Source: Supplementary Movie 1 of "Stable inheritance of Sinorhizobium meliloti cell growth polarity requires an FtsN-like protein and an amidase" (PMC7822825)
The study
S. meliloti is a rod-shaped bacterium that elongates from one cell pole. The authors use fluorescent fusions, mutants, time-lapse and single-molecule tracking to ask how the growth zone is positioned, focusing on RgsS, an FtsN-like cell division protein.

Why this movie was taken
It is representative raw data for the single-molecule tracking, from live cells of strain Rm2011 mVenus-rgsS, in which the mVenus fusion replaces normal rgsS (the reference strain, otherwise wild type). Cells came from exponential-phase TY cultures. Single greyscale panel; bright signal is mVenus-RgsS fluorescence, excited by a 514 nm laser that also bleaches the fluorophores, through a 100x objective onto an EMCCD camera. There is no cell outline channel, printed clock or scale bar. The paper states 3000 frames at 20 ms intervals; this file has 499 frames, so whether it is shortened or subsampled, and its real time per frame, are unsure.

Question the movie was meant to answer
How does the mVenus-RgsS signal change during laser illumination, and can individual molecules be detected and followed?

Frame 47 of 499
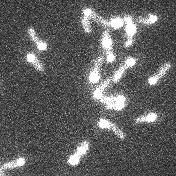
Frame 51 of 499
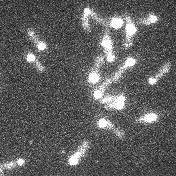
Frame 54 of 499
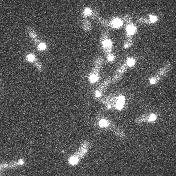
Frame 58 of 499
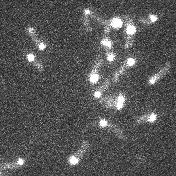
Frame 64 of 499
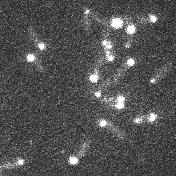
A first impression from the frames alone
The late single spots cannot be survivors of the fast early bleaching; a slow or reversible dark pool probably supplies them. Seen: body signal roughly halves in about ten frames after the laser comes on, yet compact spots still light at frame 499 and the mean spot count falls only from about nine to six or seven late on. A single decay with a ten-frame half-life would pass through about 45 half-lives by the end and leave nothing. Established: YFP variants enter long reversible dark states. Inference: much of the late signal may be mVenus returning from darkness, with a slower-bleaching subset or autofluorescence in the haze also possible. This matters because tracks taken from this phase may start and end by photophysics as well as by RgsS binding. A mid-recording change in laser power or frame sampling would be a trivial cause.

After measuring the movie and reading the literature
Late spots look like molecules switching back on
At 14 bright sites in one laser movie of bacteria, late pinpoint signals appear as new light at nearly the same place, as if tagged proteins flicker back from a dark state, so how long a spot stays lit probably understates how long a protein stays in place.

The proof that would settle this, fixed or untagged cells and a dark pause, does not exist for this movie. What follows is new light and its position, seen at 14 loci in one field; the dark-state chemistry is inferred.

When the laser comes on, mVenus-RgsS in the cell body halves in about ten frames and then fades far more slowly. One exponential fails, in the pooled body and in seven of eight separate objects; two components or a power law fit. The reader's spot count was not reproduced. A curved decay alone proves no dark pool, since slow-bleaching molecules or autofluorescence could give it.

So I followed single sites, which switch repeatedly between near dark and a similar bright level. If a visible wandering molecule were captured, the rest of the cell should dim. Over 65 switch-on events the spot gains 2012 counts and the surroundings change by +457 +/- 152; an injected wandering molecule gives -1505 +/- 147. Ten of 65 events do show a loss above 1000, but random times do so equally often. The crowded locus (43,109) gives -614 +/- 535, which decides nothing by itself. Visible capture is therefore not the main source.

Relit spots return to nearly the same place: 53 of 60 consecutive lit periods agree within 0.42 px and none differs by more than 0.6 px, about the repeatability within one lit period. Uniform placement would give 1.36 px, but that comparison is generous: at 5 of 13 loci the whole polar patch is narrow, so different molecules could mimic a return. Distance also grows with dark gap, and 19 of 191 pairs lie beyond 0.6 px. I hold a dark pool at about 85%, and the same molecule returning at about 60%.

The paper plots this movie's bleaching curve and analysed about frames 500-2500, after this file ends. It warns that bleaching and mobility shorten residence; I found no mention of blinking. Its other tracking figures show displacement, dwell and position, not relighting. Its mean track lifetime, 10 frames, resembles the lit periods here, mean 12.5, median 8. The 0.34 s residence is thus probably limited partly by the fluorophore, and some RgsS may stay fixed for about 4.5 s. Mutant differences are not overturned, since all share the tag.

A review I opened already states that blinking splits tracks and describes reversible YFP bleaching in bacteria. What remains new is this one case and its bearing on one published number.

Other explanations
Capture of visible mobile RgsS at the pole: for, 20% mobile fraction in the paper, visible haze, noisy negative budgets at two of 14 loci (-614 +/- 535, -74 +/- 656); against, the 65-event budget with injected control. Main source: 5-10%.
Arrival of dark molecules that then light, or different dark molecules at one small patch: fits the budget, and small patches at 5 of 13 loci allow it. Still a dark pool; about 30-40% as the main reason for same-place return.
Slow-bleaching or never-bleached survivors: can give the curved decay; cannot give step-on from near zero. Under 5% as source of the events; may contribute to haze.
New mVenus maturation: by estimate (about 45 molecules per cell, my inference; 117 min doubling) about 0.1 per cell in 9 s, against 45, 53, 42 relightings per ~2 s at 14 loci. Under 1%.
Autofluorescence: not tested; possible in the constant haze (7.6).
Laser or sampling change: cell-free background is flat late (21.4, then 22.1) but falls from about 35 to 24 in the first 50 frames at all distances, so early laser settling or medium bleaching cannot be excluded; a one-third fall cannot account for the tenfold body loss or for single spots switching.
Drift: 0 px between early and late averages.

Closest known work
Nearest, PMC6198114 (opened): review stating that fluorescent-protein blinking splits long tracks into short ones, and describing bacterial ribosome-YFP tracking by reversible photobleaching. Same mechanism and consequence; left as new: only the demonstration for mVenus-RgsS in this movie.
PMC4571581 (opened): single immobilised eYFP blinking and reversible dark states in vitro, 488 nm.
PMC8565344 (opened): SMTracker 2.0 with mVenus; dwell times underestimated by bleaching; no reversible return in the passages searched.
PMC6200787 (opened): YFP-MreB bleaching half-life 1.3-1.4 s as dwell control; no blinking in the passages searched.
PMC3144238, PMC7536177 (not opened; listings): photoblinking in PALM. PMC5225950 could not be opened. PMC7327166 (not opened): Rgs localisation.

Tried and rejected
Single-exponential bleaching. Subsampling by six. Late laser step. Capture of visible molecules as main source (injected control). Uniform random placement, kept only as a generous null. First reader's spot count. Patch width at f47-52 was dropped: the clipped fits give 2-4.5 px, mixed with body haze. Focus-versus-body bleaching before f100 was dropped for clipping.

